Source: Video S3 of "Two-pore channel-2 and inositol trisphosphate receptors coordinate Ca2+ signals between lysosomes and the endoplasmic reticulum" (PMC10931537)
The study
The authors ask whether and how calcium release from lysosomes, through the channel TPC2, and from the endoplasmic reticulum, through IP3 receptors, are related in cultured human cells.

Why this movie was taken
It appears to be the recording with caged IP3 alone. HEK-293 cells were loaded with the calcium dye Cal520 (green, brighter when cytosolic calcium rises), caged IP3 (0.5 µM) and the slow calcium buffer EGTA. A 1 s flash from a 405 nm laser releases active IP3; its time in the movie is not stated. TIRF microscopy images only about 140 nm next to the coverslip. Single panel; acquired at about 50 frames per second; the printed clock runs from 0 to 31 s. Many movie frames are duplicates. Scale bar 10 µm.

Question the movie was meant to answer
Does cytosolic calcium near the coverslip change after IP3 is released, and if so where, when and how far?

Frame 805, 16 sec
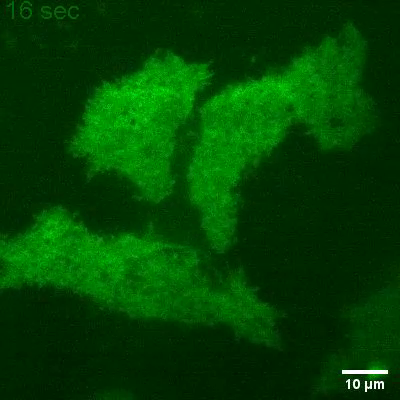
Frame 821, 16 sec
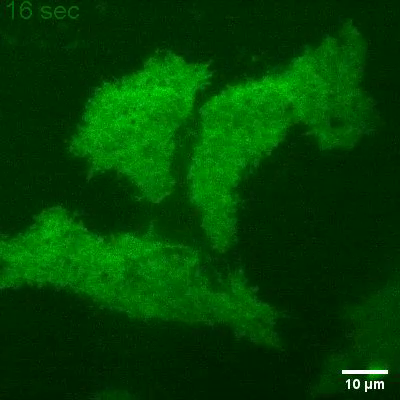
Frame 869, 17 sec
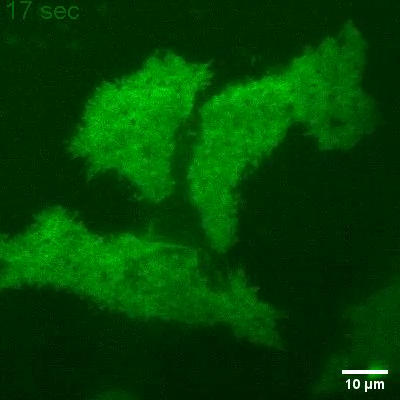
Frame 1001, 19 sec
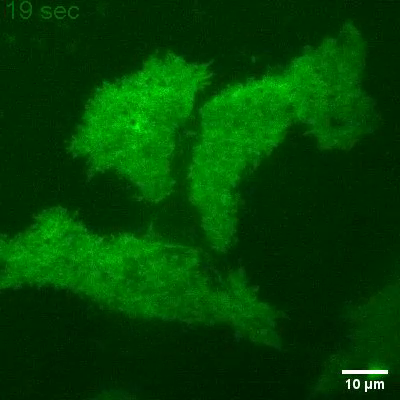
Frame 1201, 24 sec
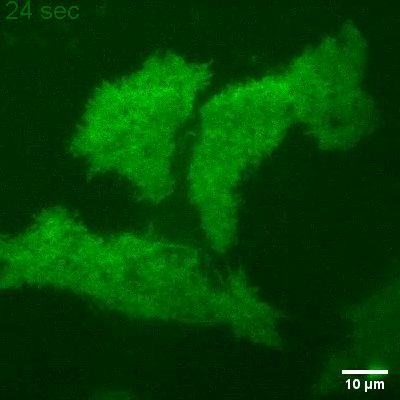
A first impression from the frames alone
A strong, flat-topped puff arises beside a stationary dye-poor organelle and shuts off abruptly. Seen: frame 1001 shows a compact Cal520 flare hugging the dye-poor spot. The notes measured a jump at about 19.7 s, a hold near 40% above rest for about 0.3 s, then a fall to under 10% within about 60 ms after 20.0 s. The spot stays dark and in place. A weaker flash occurred about 2 µm from it at 14.0 s. Known: lysosomes can lie beside ER calcium-release sites, and the study concerns TPC2 and IP3 receptors. Inference: this could be a lysosome-ER junction where either store, or both, feeds the event. Against: nothing labels the spot, and with about nine sites in this cell one close pairing is plausible by chance.

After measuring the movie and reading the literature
A long calcium puff near a dark spot
One calcium flash in a human cell stayed on unusually long and then shut off abruptly, but one such event near an unlabelled dark spot is no closer than chance readily gives, and flat-topped puffs are already described in these cells.

Releasing IP3 inside a cell makes small clusters of IP3 receptors on the endoplasmic reticulum (ER) open together, giving a brief local calcium flash called a puff. The first reader picked out one strong, flat-topped puff beside a dark spot and wondered whether the spot is a lysosome and the pair a junction between two stores. The decisive tests, labelling lysosomes and blocking either channel in this preparation, cannot be run on this movie, so cause remains inferred.

The puff is there, once. For about 0.35 s the signal stood 35-52% above rest (noise 2.4%), then fell to 9% within one kept frame, at most 60 ms. Frames keep changing and pixels are not clipped. No event was detected before a printed mark that probably shows the UV flash. A weaker flash at 14.0 s came from the same point to within about 0.2 µm: one site that fired briefly, then for long. The dark spot does stay in place and dark.

The link between them is not supported. Centre to centre they are 1.5-1.7 µm apart; organelle contacts span tens of nanometres. With 13 release sites in this cell, at least one would lie within 1.6 µm of the two darkest spots with a chance of 0.37, and in four movies sites were no closer to dark spots than random points.

One measurement leans the other way. Sites that fire long are somewhat nearer to spots here (p 0.06-0.39) and in Video S4 (p 0.015-0.43). Over five movies and four definitions, one of 20 tests falls below 0.05, as chance would give, and Video S1 leans the opposite way in three of four. With 3-4 long sites here, a weak link cannot be excluded.

Nor does the shape identify the store. Long, flat events make up 4 of 53 in this movie and occur in all four others, including cells lacking IP3 receptors and driven by TPC2 agonists.

The paper shows this field in Fig. 4A, with an oval at 18-22 s matching the puff. It pools amplitudes and mean rise and fall times but, in the passages read, does not discuss plateaus or dark spots. The nearest known result is PMC9971896: about 18% 'square' puffs in HEK cells after caged IP3, mechanism open. Mean duration in wild-type HEK cells is about 30 ms with considerable variation, so this puff is unusually long but not new in kind.

Seen: one real, long, abruptly ending puff at a site that fired twice. Untested: which store fed it, and what the spot is.

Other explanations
1. Lysosome-ER junction event: about 8%. For: 1.5-1.7 µm from a stationary dark spot; weak leaning of long sites towards spots; IP3 receptors associate with ER-lysosome contacts (PMC6302550). Against: contacts span tens of nanometres (established knowledge), the spot is unlabelled, proximity is at chance, and spread around the puff centre is not lopsided towards the spot (0.16-0.24 in eight directions, lowest on the spot side).
2. Pure lysosomal TPC2 event: about 3%. For: long plateau-like events also occur in the IP3-receptor-knockout movie with TPC2 agonists, so shape does not identify the store. Against: no TPC2 agonist here, and no events before the probable flash.
3. Several close sites or re-openings merged into a plateau: a version of the main explanation, not excluded; the centroid is steady within about 1 px.
4. Artefact (frozen frames, clipping, focus): about 1%; against it, checks.
The remainder is unassigned.

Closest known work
Nearest: PMC9971896 (opened by passages): HEK cells, caged IP3, TIRF; 'square' puffs with a sustained plateau, about 18% excluded from kinetic analysis, mechanism not addressed. Same shape and method; differs in receptor line (SNAP-IP3R3 and mutant), and the passages read say nothing of puffs near lysosomes. What is left as new here is only one example near an unlabelled spot.
PMC6127726 (opened by passages): wild-type HEK puffs, mean half-duration about 30 ms, considerable variation in shape and duration; this event is longer.
PMC5702060 (opened by passages): fixed puff sites in HEK cells after caged IP3.
PMC6302550 (opened by passages): labelled IP3 receptors and lysosomes associate in HeLa cells; the passages read do not measure puff-to-lysosome distance.
PMC9346130 (opened by passages): TPC2 'tuffs' in HEK cells, kinetically puff-like.
PMC7253181 (abstract opening only): puffs and global signals.

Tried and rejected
Frozen frames and clipping as the cause of the flat top: rejected. Sites nearer dark spots than random, three thresholds in four movies: none significant, lowest p 0.15. Long-firing sites nearer spots than short-firing ones, five movies and four definitions: 1 of 20 below 0.05 (Video S4, p 0.015), not kept because it is one in twenty and depends on the definition. A first detector including cell edges gave event median 3.5 µm against 2.8 µm random; its output for other movies was cut off. In a check the spot-tracking window also held the second spot, so it was repeated separately. The largest knockout event (frame 880) has up to 62% of pixels clipped and is not used for shape. Detections below 0.25 may be noise or edge movement and are left out of the shape and distance tests, except that the 13 broad-cell sites use 0.2. The main movie keeps every third frame and Video S4 every sixth, which biases durations upwards and limits timing. Searches cover only open papers.

